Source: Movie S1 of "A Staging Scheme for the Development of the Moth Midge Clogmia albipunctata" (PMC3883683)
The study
The authors describe the life cycle and embryonic development of a non-drosophilid fly, the moth midge Clogmia albipunctata, using live time-lapse films, stained fixed embryos and scanning electron microscopy, and compare it with Drosophila melanogaster.

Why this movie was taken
It is a basic record of embryonic development for defining stages. Eggs from a laboratory culture were dissected from females and activated by osmotic shock; no mutant or experimental perturbation is described. The transparent chorion was left on. Embryos lay in a little water under 10S voltalef oil, without a coverslip, at 25°C. Single panel, transmitted light (DIC, 20× objective), greyscale, no fluorescent marker. The embryo followed is in lateral view, anterior left, dorsal up; other eggs are partly visible at the edges. Images were taken every 1 min; the printed clock runs from 18 to 3756 min, apparently counted from egg activation. The file has many repeated frames (about 468 distinct of 3742). Scale bar 100 µm.

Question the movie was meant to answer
What visible changes in shape, surface and internal organisation does the embryo go through, and when does each occur?

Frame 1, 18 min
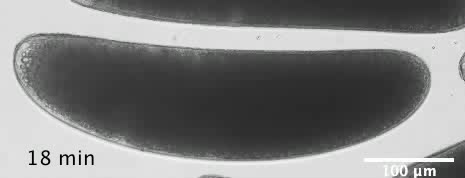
The egg is a single giant cell, packed with the yolk that will feed the embryo until hatching. That yolk scatters light and makes the interior nearly opaque, so most of what we can follow will happen in the paler cytoplasm at the surface. A transparent chorion, left on, and a vitelline envelope enclose it. In Drosophila and other flies, the early nuclei divide without cell membranes between them, spread through the yolk and reach the cortex. Membranes then grow in around them to form the blastoderm, the epithelium that gastrulates, extends its germ band, segments and builds the larva. The film asks when this midge, a distant relative of Drosophila, reaches each of these steps and in what form.

At 18 min after activation the embryo is still before any visible cellular organisation. The yolk nearly fills the shell, leaving only a thin, granular rim of cytoplasm, somewhat clearer at the anterior pole, where round, droplet-like inclusions collect, and in a small patch under the anterior dorsal surface. No cell outlines, pole cells or furrows are visible, and the posterior pole is smooth. Nuclei cannot be seen through the yolk; the egg is probably finishing meiosis or beginning its first cleavages, with osmotic shock having replaced the normal trigger at laying.

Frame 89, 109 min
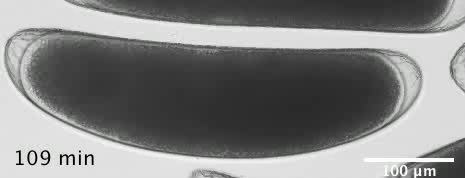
The egg is pulling back from its shell at both ends while still a syncytium. By 74 min a space has opened at the posterior pole; by 88 min there is one at the anterior too, and by 109 min each is roughly 20 µm deep. The chorion keeps its length, so the egg inside has shortened, by roughly 8%. In Drosophila, early cleavage embryos likewise withdraw from the poles of the vitelline envelope. Here the retreating edge could be the envelope with the egg or the egg surface alone; the frames do not settle which.

Actomyosin contraction of the cortex is a plausible cause, but water loss after the osmotic shock would also fit. A neighbouring egg opens a similar space, which suits either a shared developmental timetable or shared medium.

The anterior droplets are no longer distinct, and a paler rim now outlines both poles. Cytoplasm separating from yolk could produce it, but the egg has also slipped out of focus since 74 min, and a blurred edge carries a bright halo, so the rim is weak evidence. Nuclei are probably dividing inside, but no nuclei or pole cells are visible.

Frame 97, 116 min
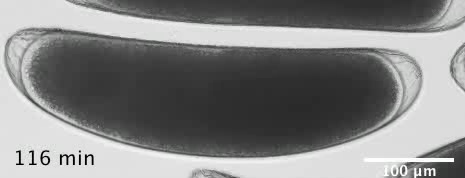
The egg has almost stopped pulling back from its shell. Over these 7 min its posterior surface retreats by less than 2 µm while the chorion stays in place, so the earlier shortening is levelling off and the embryo shows no new step.

The dark yolk edge at that pole moves by about 3 µm, slightly more than the surface, so the pale rim between them widens from roughly 8 to 9 µm. Yolk-poor cytoplasm could be collecting at the pole: in Drosophila, cortical contractions timed by the cell cycle drive cytoplasmic flows that help spread the cleavage nuclei, and cytoplasm accumulates at the cortex where they will arrive. A change of about 1 µm at a slightly blurred edge, where a bright halo adds to the rim, cannot establish such a flow, and yolk settling would look the same.

The anterior rim changes little. No nuclei, pole buds or cell outlines are visible, so the embryo still looks syncytial, with any dividing nuclei hidden by yolk.

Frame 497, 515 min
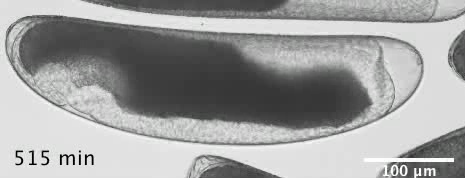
The embryo has gone from syncytium to epithelium and is now gastrulating. Small rounded bulges, about a nucleus apart, push out over the surface and the posterior pole at 207–214 min, as the first nuclei reach the cortex; those at the pole may be pole-cell buds. The egg refills its polar spaces only then, between 214 and 228 min, which makes irreversible water loss an unlikely cause of the earlier withdrawal. The paler cortical layer deepens to roughly 20 µm and gains radial striations and a smooth inner border by 410–445 min: a columnar blastoderm, with membranes probably grown in between nuclei. Polar spaces reopen from about 380 min.

The yolk outline first buckles ventrally at 459–466 min. By 494–501 min a deep fold cuts the dorsal epithelium at about 73% of egg length. Its lip then sweeps back to near the posterior pole by 515 min, over 5 µm/min. It is probably the posterior amnioserosal fold, drawing the future covering over the germ band, whose thick tissue now runs round the posterior and forward to about mid-length beneath it. Cell intercalation probably drives this extension, as in Drosophila. A folded anteroventral mass is probably the head primordium. Over the anterior dorsal yolk the covering is very thin, fitting the anterodorsal serosa anlage described in Clogmia (PMC3897886).

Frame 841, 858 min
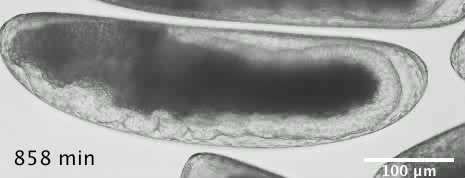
The embryo wraps itself in extraembryonic membranes, finishes most of its germ band extension and begins to show segments. Thin fold lips creep along the ventral side from both ends, the posterior one at about 3 µm/min between 529 and 557 min, and join below the trunk by about 564 min. Afterwards thin, wrinkled layers line the shell around the band. They are probably amnion and serosa, closing as paired folds; Clogmia is known to have both, whereas Drosophila has a single amnioserosa.

The dorsal tip of the band stalls near 55–58% of egg length from the anterior until about 585 min, then advances by roughly 75 µm to 41% by 725 min, about 0.5 µm/min, and thereafter only creeps. The band is therefore close to fully extended, with no retraction yet.

From about 600 min the ventral band's yolk-facing border is scalloped into repeated bulges, probably mesoderm gathering into segmental blocks. By 802 min, grooves notch the outer ventral surface behind the head and are deeper at 858 min, suggesting that the gnathal and anterior trunk segments become visible first. The head mass flattens along the yolk while the yolk above it turns paler, perhaps because head lobes spread over its flanks. The anterior space that opened by about 600 min has largely refilled.

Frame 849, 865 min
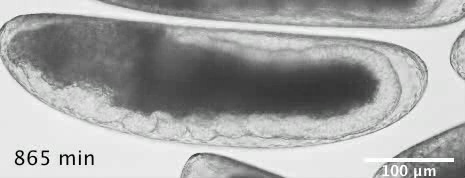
The embryo stays at the fully extended germ band stage and its segments continue to take shape, with little movement over these 7 min. The dorsal tip of the band remains at about 40% of egg length, so extension has essentially stopped and retraction has not begun.

Along the ventral side, the outer grooves behind the head are easier to follow. They outline a short series of rounded bulges, roughly 30 µm apart, that fade toward the posterior. This suits the idea that gnathal and anterior trunk segments become visible first, probably as epidermal cells constrict or shorten at the segment borders. The previous frame was more heavily compressed, so not all of this sharpening need be growth.

Near the dorsal tip, the band's outer surface now shows as a distinct line beneath a clearer layer. That could be the epithelium separating slightly from its extraembryonic covering, but the interval is too short to tell. The yolk and head mass keep their shape.

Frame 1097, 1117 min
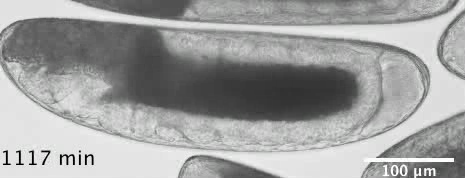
The embryo is compacting and shifting toward the head end while staying at the extended germ band stage. From about 900 min the posterior bend of the band moves forward by some 20 µm, and ventral segment grooves slide the same way at roughly 0.15 µm/min. Trunk grooves stay some 35 µm apart, so the trunk shifts more than it shortens, and the head end takes up most of the compression. The dorsal tip stays near 40% of egg length, so this is not yet clear retraction; the dorsal arm instead becomes shorter, thicker and blunter, probably through cell rearrangement and proliferation.

The head tissue thickens and reaches the anterior pole, displacing yolk dorsally. The gnathal grooves are deepest near 950 min, then become harder to follow, perhaps because bulging appendage buds or shifting tissue leave the focal plane.

The vacated posterior space deepens from about 30 to 53 µm and its contents turn greyer, suggesting fluid gaining solutes or fine particles. A wrinkled layer remains against the shell there, probably serosa. The clear layer that lay over the dorsal arm is gone by about 990 min, filled by the thickened band.

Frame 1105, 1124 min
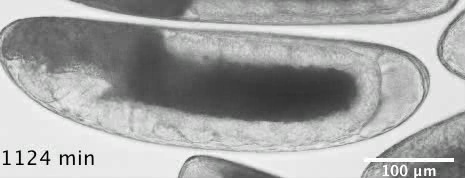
The embryo holds at the extended germ band stage, with no clear morphogenetic step in these 7 min. The dorsal tip stays near 40% of egg length, and the posterior bend and its fluid-filled space keep their positions to within a few micrometres. The forward compaction is therefore too slow to register here, and retraction has not visibly begun.

In the head, an oblique line running inward from the ventral surface keeps its shape, so it is probably a real tissue border. It may mark a fold between head lobes and gnathal tissue, or the stomodeal invagination; a single lateral view cannot separate these. The fold and the yolk edge above it sit perhaps 2 µm farther dorsally, consistent with continued head thickening but too little to establish it. Cell division, neuroblast formation and organ primordia may well be advancing, but nothing here resolves them.

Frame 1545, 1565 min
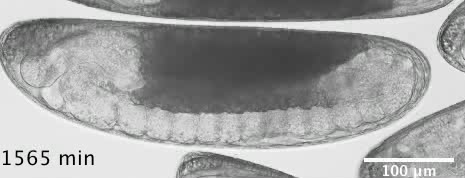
The germ band retracts, moving the embryo's posterior end from the dorsal side back to the posterior pole. The dorsal tip stays near 40% of egg length at 1194 min, reaches about 50% by 1341 min, then accelerates. Between 1418 and 1488 min the tissue front travels from about 60% to 80%, over 1 µm/min, then slows. Meanwhile ventral segment grooves slide forward by up to about 100 µm, stopping near 1490 min, so posterior segments are drawn round the bend onto the ventral side. Trunk segments also shorten, from some 35 to 26 µm, consistent with cell-shape changes within segments.

Yolk fills the dorsal side behind the tail, beneath a covering too thin to resolve, probably extraembryonic epithelium, so dorsal closure still lies ahead. The posterior fluid space darkens until about 1430 min, shrinks as the tail rounds the pole, and is gone by about 1516 min. A neighbouring egg shows a similar shift.

In Drosophila, retraction combines segment cell-shape changes with amnioserosa pulling; here the force source is unknown. The segment blocks are probably epidermis with underlying nervous tissue and mesoderm. The head enlarges into the yolk and forms a rounded anterior lobe, while tissue above a yolk wedge may include brain and foregut. The blunt posterior mass probably contains hindgut.

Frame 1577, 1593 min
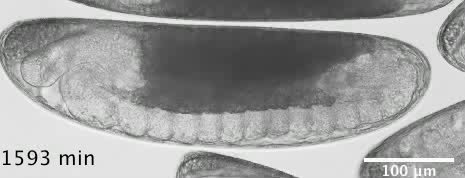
The embryo is completing germ band retraction, and its main activity now is settling the tail and sharpening the body segments. A rounded lobe at the posterior dorsal end sinks by about 6 µm toward the pole and ventral side, most of it by 1586 min, far slower than the earlier sweep. Yolk fills a little of the space it leaves. Beneath the posterior mass, a tongue of yolk becomes sharply bounded against the ventral tissue. The mass probably contains hindgut, perhaps with posterior midgut reaching into the yolk, though no lumen is resolved.

The ventral segment bulges keep their spacing of about 26 µm. They are more distinct and their grooves now easier to follow toward the tail, suggesting that the epidermis continues to indent at segment borders, although tissue shifting into focus may contribute.

In the head, the anterior lobe, possibly clypeolabrum, stands apart from the rounded, probably gnathal, tissue behind it. Yolk still occupies the dorsal side, with no sign of dorsal closure.

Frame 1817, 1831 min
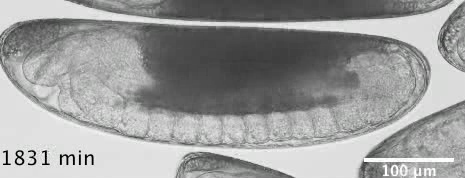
The embryo has finished retracting its germ band and now appears to be starting to reorganise its gut around the yolk. The paler posterior tissue that projected into the yolk gives way over about 40 µm. A dark, rounded patch is distinct within it by 1621 min, grows to roughly 17 µm across, and joins the main yolk by about 1754 min. Its rear edge barely moves, so this looks less like tissue sliding back than tissue opening or thinning around a yolk-filled pocket.

In Drosophila, midgut primordia spread along the yolk's flanks before enclosing it. Similar spreading could explain the hazy tissue ahead of the pocket, whose blind end may mark the midgut–hindgut junction, although yolk moving into focus could contribute.

The rounded gnathal mass becomes subdivided by oblique borders and sits closer to the anterior lobe, probably as mouthpart segments shape and gather. Ventral segments keep their spacing of about 26 µm, with borders spanning most of the tissue depth. Yolk still fills the dorsal side, without visible dorsal closure.

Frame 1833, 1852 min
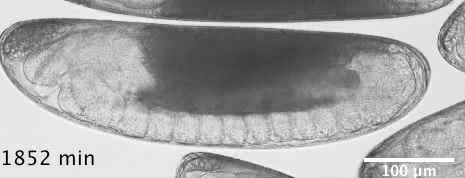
The posterior gut region is refining its border with the yolk, while the rest of the embryo holds the retracted germ band stage. Over 21 min the tissue just above the yolk pocket draws back by roughly 5 µm. Its tip stays in place and narrows into a bright point over the pocket, which gains a smooth, rounded rear rim but barely grows beyond about 20 µm and does not move.

That suits tissue reshaping around a fixed blind end better than yolk flowing backward. The point may be midgut epithelium seen edge-on, cupping the yolk as midgut does in Drosophila, though a slight change in focal level could also sharpen it. Faint lines run back from the pocket at 1845 min, and only the upper is still traceable at 1852 min; they may be hindgut walls, but no lumen is established.

The gnathal subdivisions become harder to follow, perhaps as the lobes shift in depth. Ventral segments keep their spacing, and dorsal closure is still not evident.

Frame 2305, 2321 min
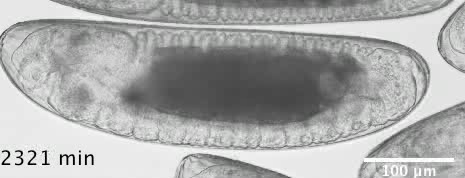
The embryo sheds its outer covering and closes its back, turning the exposed yolk mass into contents of the body. The dark, granular wedge above the head rounds up at the anterior pole at 1971–1978 min, then slides back over the head by about 100 µm in 14 min, leaving clear space at the front of the shell. By 2006 min it is a compact ball, 40–50 µm long, lodged just behind the head; it sinks into the yolk by about 2034 min. Clear space also spreads over the dorsal yolk, a thin membrane edge appears above the tail by 2006–2013 min, and the last dorsal yolk bulge is drawn in. This is probably serosa rupturing at the head and contracting, with some yolk, into a dorsal organ. In the beetle Tribolium, rupture begins anteroventrally, serosal contraction drives withdrawal (PMC4786423) and the serosa compacts into a dorsal organ (PMC3828757). No membrane cells are resolved here.

Pale tissue then covers the anterior and middle yolk from 2034 min and is continuous to the tail by 2139–2167 min, so closure appears to run from head to tail. The flanks probably rise and meet at the midline. Dorsal bulges, roughly half the ventral segment spacing, become regular by about 2216 min, perhaps annuli within segments. Yolk now tapers anteriorly and has a pale, rounded structure at its rear, suggesting gut enclosure. A neighbouring egg follows a similar sequence slightly later.

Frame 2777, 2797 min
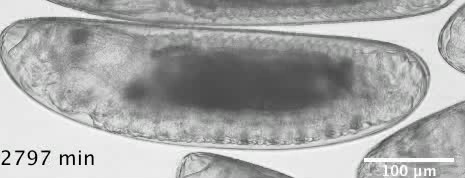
The embryo is now turning its closed body wall into a larval one, elaborating the trunk segments and reshaping tissue around the gut. By 2398 min the ventral epidermis carries finer bulges, probably annuli within segments as on the back. The dorsal bulges flatten by 2482 min and then look like low, slanted teeth, while the deep dorsal groove behind the head fades.

From about 2482 min the ventral tissue shows darker bands, roughly 30 µm apart and close to segment spacing, which could be developing muscles, ganglia or tissue borders. The yolk's ventral edge retreats dorsally by about 9 µm, gradually, whereas its rear end barely moves. Nerve cord and body-wall growth, yolk use or gut reshaping could explain this. A thin clear gap between the ventral surface and the shell opens by about 2500 min, perhaps as the body narrows.

A dark spot in the dorsal head darkens steadily, possibly eye pigment, although trapped yolk is not excluded. Cuticle secretion is plausible but unresolved.

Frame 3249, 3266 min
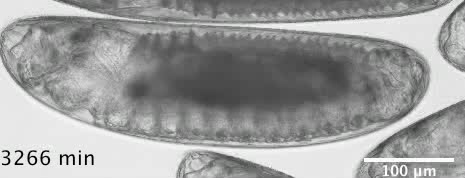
The embryo is turning its segmented trunk and gut into working larval organs, with little change in overall form. From about 2950 min the dorsal body wall gains darker, sharper teeth, and dark columns appear beneath the anterior dorsal trunk. Ventrally, bands about 28 µm apart, one per segment, extend from the skin toward the yolk, clearest anteriorly by 3112 min. A neighbouring egg develops similar stripes. Cuticle thickening and body-wall muscle formation would fit, though pigment or shadowing could contribute.

Behind the head spot, pale tissue acquires fine oblique striations, clearest at 3266 min, probably muscle fibres of the head and mouthparts. The spot itself keeps darkening, both outright and relative to the tissue around it, which favours accumulating eye pigment over trapped yolk.

At the rear, a U-shaped structure roughly 15 µm wide becomes outlined from about 2965 min and later shows internal lines, perhaps a hindgut loop acquiring a lumen or cuticular lining. Yolk persists with blurrier margins; its use cannot be measured, and hatching has not begun.

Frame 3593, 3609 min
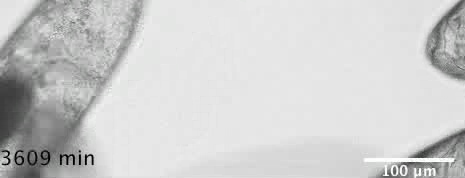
The embryo probably begins moving as a larva, after a slow final phase inside the shell. Until 3497 min the trunk and gut hold their layout, apart from a paler patch about 15 µm wide at the rear of the yolk, perhaps a gap in the yolk or overlying gut tissue. By 3553 min the ventral clear spaces have largely closed and the body presses against the shell. Insects often swallow fluid and swell before hatching, though a focus shift could contribute.

The dorsal head spot turns compact and almost black between 3546 and 3581 min and resolves into two adjacent dots, as expected of a pigmenting larval eye.

The embryo keeps its place through 3595 min. From 3581 min it stops lying still: its head, middle and rear shift by different amounts, about 2–3 µm, and the egg beside its tail is jostled, as if larvae were flexing. By 3602 min it has gone, with other animals lying across its site, and by 3609 min the eggs above and below are gone while those to the rear shift only modestly. This argues against simple stage drift and suits muscular larvae pushing eggs about. An oblique body with granular tissue and a dark, probably yolk-filled mass then lies near the former head end. It may be this animal or a neighbour; no torn shell is visible, so hatching is likely but unproven.

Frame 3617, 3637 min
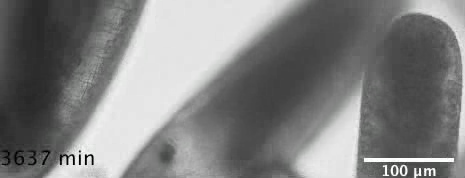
At least one animal has hatched, because by 3616 min a body fringed with short spines carries long, fine bristles that project tens of micrometres into open medium, with no shell around them. This strengthens the earlier reading that larvae were pushing eggs about, but the followed embryo can no longer be identified, so its own hatching time remains unknown.

Different bodies occupy the field every 7 min up to 3630 min, far faster than any earlier morphogenetic movement. Muscle-driven crawling, with larvae shoving unhatched neighbours, is the likely cause. Bristles probably provide touch sensation, and spines may give grip.

One animal shows a row of pale units about 31 µm apart, close to the late embryonic segment spacing, perhaps ganglia or segmental body-wall tissue. Another, from 3630 min, has a compact dark spot in a pale head, supporting eye pigment, and holds its place to 3637 min. The dark interior behind it is probably yolk-filled gut. Fine crossed lines along another flank at 3637 min are too mixed with image compression to identify as muscle or cuticle.

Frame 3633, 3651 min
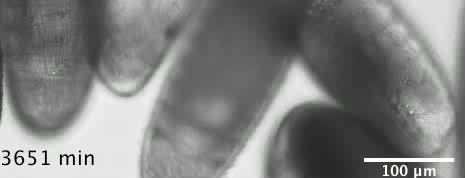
Hatched larvae are probably still shoving through the clutch: the eggs have been rearranged twice in 14 min, and the bodies in view at 3651 min mostly look unhatched. Several have smooth, rounded ends, one with a clear gap beneath its shell and another with a shell line standing about 10 µm off its flank. No free bristles are visible now, so the forces moving these eggs probably come from larvae out of view, or from embryos flexing inside their shells.

At 3644 min a pale, granular sheet more than 100 µm across, bearing dark specks and thin beaded lines, lies between darker bodies. It is gone by 3651 min. An empty, torn eggshell with debris would fit, but so would a larval surface in focus.

One enclosed embryo has a dark spot about 15 µm wide at the side of its pale end, again suggesting an eye. Its neighbour seems to carry crossed lines, but these follow compression blocks and say nothing about muscle or cuticle.

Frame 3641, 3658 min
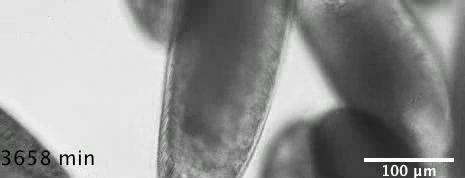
Animals are still being displaced through the clutch, and the movement is patchy. The two embryos that lay beside each other at 3651 min are gone, leaving open medium with no torn shell, while the large egg on the opposite side barely moves. Uneven displacement again suits pushing by hatched larvae or flexing embryos better than drift of the whole field, though no larva is caught pushing.

The central animal, probably the same one turned more upright, still seems enclosed, with thin lines running a few micrometres outside its flanks. It is now in better focus, and a dark core, probably yolk-filled midgut, tapers into granular tissue that could be body wall and fat body. Short, slanted marks repeat along one flank, perhaps cuticular spines or bristles folded against the body, ready for hatching.

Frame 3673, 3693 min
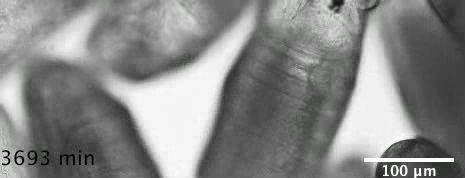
The central animal is a fully formed larva being moved, or moving itself, head into view, and it probably rolls as it goes. Its dark core, probably yolk-filled midgut, slides about 30 µm between 3672 and 3679 min, and a pale head with a compact eye spot about 15 µm wide follows by 3686 min. The head then nearly holds its place. A second animal shows the same kind of spot in a pale head at 3665 min, supporting eye pigment.

A dark line beside the gut at 3672–3679 min could be a gas-filled tracheal trunk, which in other fly larvae fills around hatching, or simply the gut margin.

By 3693 min the flanks bulge into blunt shoulders behind the head, where fine transverse lines suggest folded cuticular annuli. Muscular contraction would fit, but a neighbour becomes angular simultaneously, so shared compression or water loss is possible. The shell lines, last clear at 3665 min, are no longer distinct; whether it has hatched remains unsettled.

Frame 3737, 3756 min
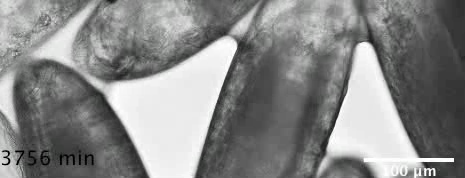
The animals in view become almost still after the last rearrangement, between 3700 and 3714 min. From then until 3756 min, their outlines hold to within a few micrometres. The central animal and its angular neighbour both lose their shoulders by 3700 min, while the transverse lines of the central one persist. Such shared relaxation favours a passing squeeze over muscle contraction or lasting water loss.

By 3714 min the central animal's eye spot and transverse lines are gone. It may have rolled, shifted or been replaced, and sharper focus also contributes. A dark core, probably yolk-filled gut, now lies between granular layers about 20 µm wide, probably body wall and fat body. Rounded menisci bridge adjacent animals, so water films under the oil could hold them together.

A blurred dark shape crosses the neighbour and adjacent gap only at 3735 min, perhaps a hatched larva crawling above. The quiet animals may still be enclosed; the followed embryo's hatching remains unresolved.

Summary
The Clogmia egg begins as one yolk-packed cell and builds a larva around that food store. After activation the egg withdrew from the shell poles (74–109 min). It refilled them at 214–228 min, just as rounded bulges, probably the first nuclei to arrive, appeared over the surface. A columnar blastoderm stood by about 410–445 min. Gastrulation began near 460 min; a dorsal fold, probably amnioserosal, swept to the posterior by 515 min, and fold lips met ventrally by about 564 min. The germ band extended to about 40% of egg length from the anterior by 725 min, and segment grooves formed. The embryo then shifted forward (900–1117 min) and retracted its germ band, fastest at 1418–1488 min and essentially complete by 1593 min, while its segments shortened from some 35 to 26 µm. Tissue around the posterior yolk reshaped, probably as midgut formed. At 1971–2034 min the outer covering, probably serosa, withdrew over the head into the yolk, and dorsal tissue enclosed the yolk by 2139–2167 min. Later the body wall gained finer annuli and sharper teeth, and probable muscle and eye pigment appeared. The embryo was in place at 3595 min and gone by 3602 min; by 3616 min at least one larva had hatched. The forces, and the cell behaviours behind most steps, are inferred from other insects.

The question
The movie answers the question partly: well for the order and timing of outward changes, poorly for internal ones. The yolk-filled egg (18 min), segmented extended germ band (865 min) and retracted embryo with regular ventral segments (1831 min) are clear. So are blastoderm formation (207–445 min), gastrulation (459–515 min), folding of the membranes (494–564 min), retraction (1194–1593 min), membrane withdrawal (1971–2034 min) and dorsal closure (2034–2167 min). Yolk hides cleavage, and one unlabelled lateral view leaves pole cells, the identity of each membrane, nervous system and gut lumen unresolved or uncertain. Hatching is shown for another animal (3616 min), but the followed embryo's own hatching time is not; from 3602 min it can no longer be identified.

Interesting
1. The dark wedge above the head rounds up, slides back about 100 µm in 14 min, and sinks into the yolk behind the head by 2034 min, just before the back closes. Serosal rupture and contraction into a dorsal organ, as in Tribolium (PMC4786423), would explain it. The movement is certain, and a neighbouring egg repeats it; the tissue is inferred. Label serosal and amniotic nuclei, image from the dorsal side, and test whether cutting the serosa stops closure.

2. The egg shortens by about 8%, then refills its shell within about 14 min as surface bulges appear. Cortical actomyosin contraction, relaxing or giving way when nuclei reach the cortex, could cause this. The reversal and its timing are certain, and a second embryo (Movie S2) refills at a similar time; the cause is not known, and osmotic activation may contribute. Compare naturally laid eggs, image myosin and nuclei, and inhibit Rho kinase.

3. Ventral segments slide forward from about 900 min, well before the dorsal tip retracts, and keep sliding until nearly 1490 min, while a posterior fluid space deepens to about 53 µm and darkens. Early forward compaction and retraction may be one continuous movement, helped by later segment shortening. The slide and shortening are measured, the mechanism is speculative. Track cells, use a dye to find which membranes bound the space, and puncture it to see whether the shift persists.

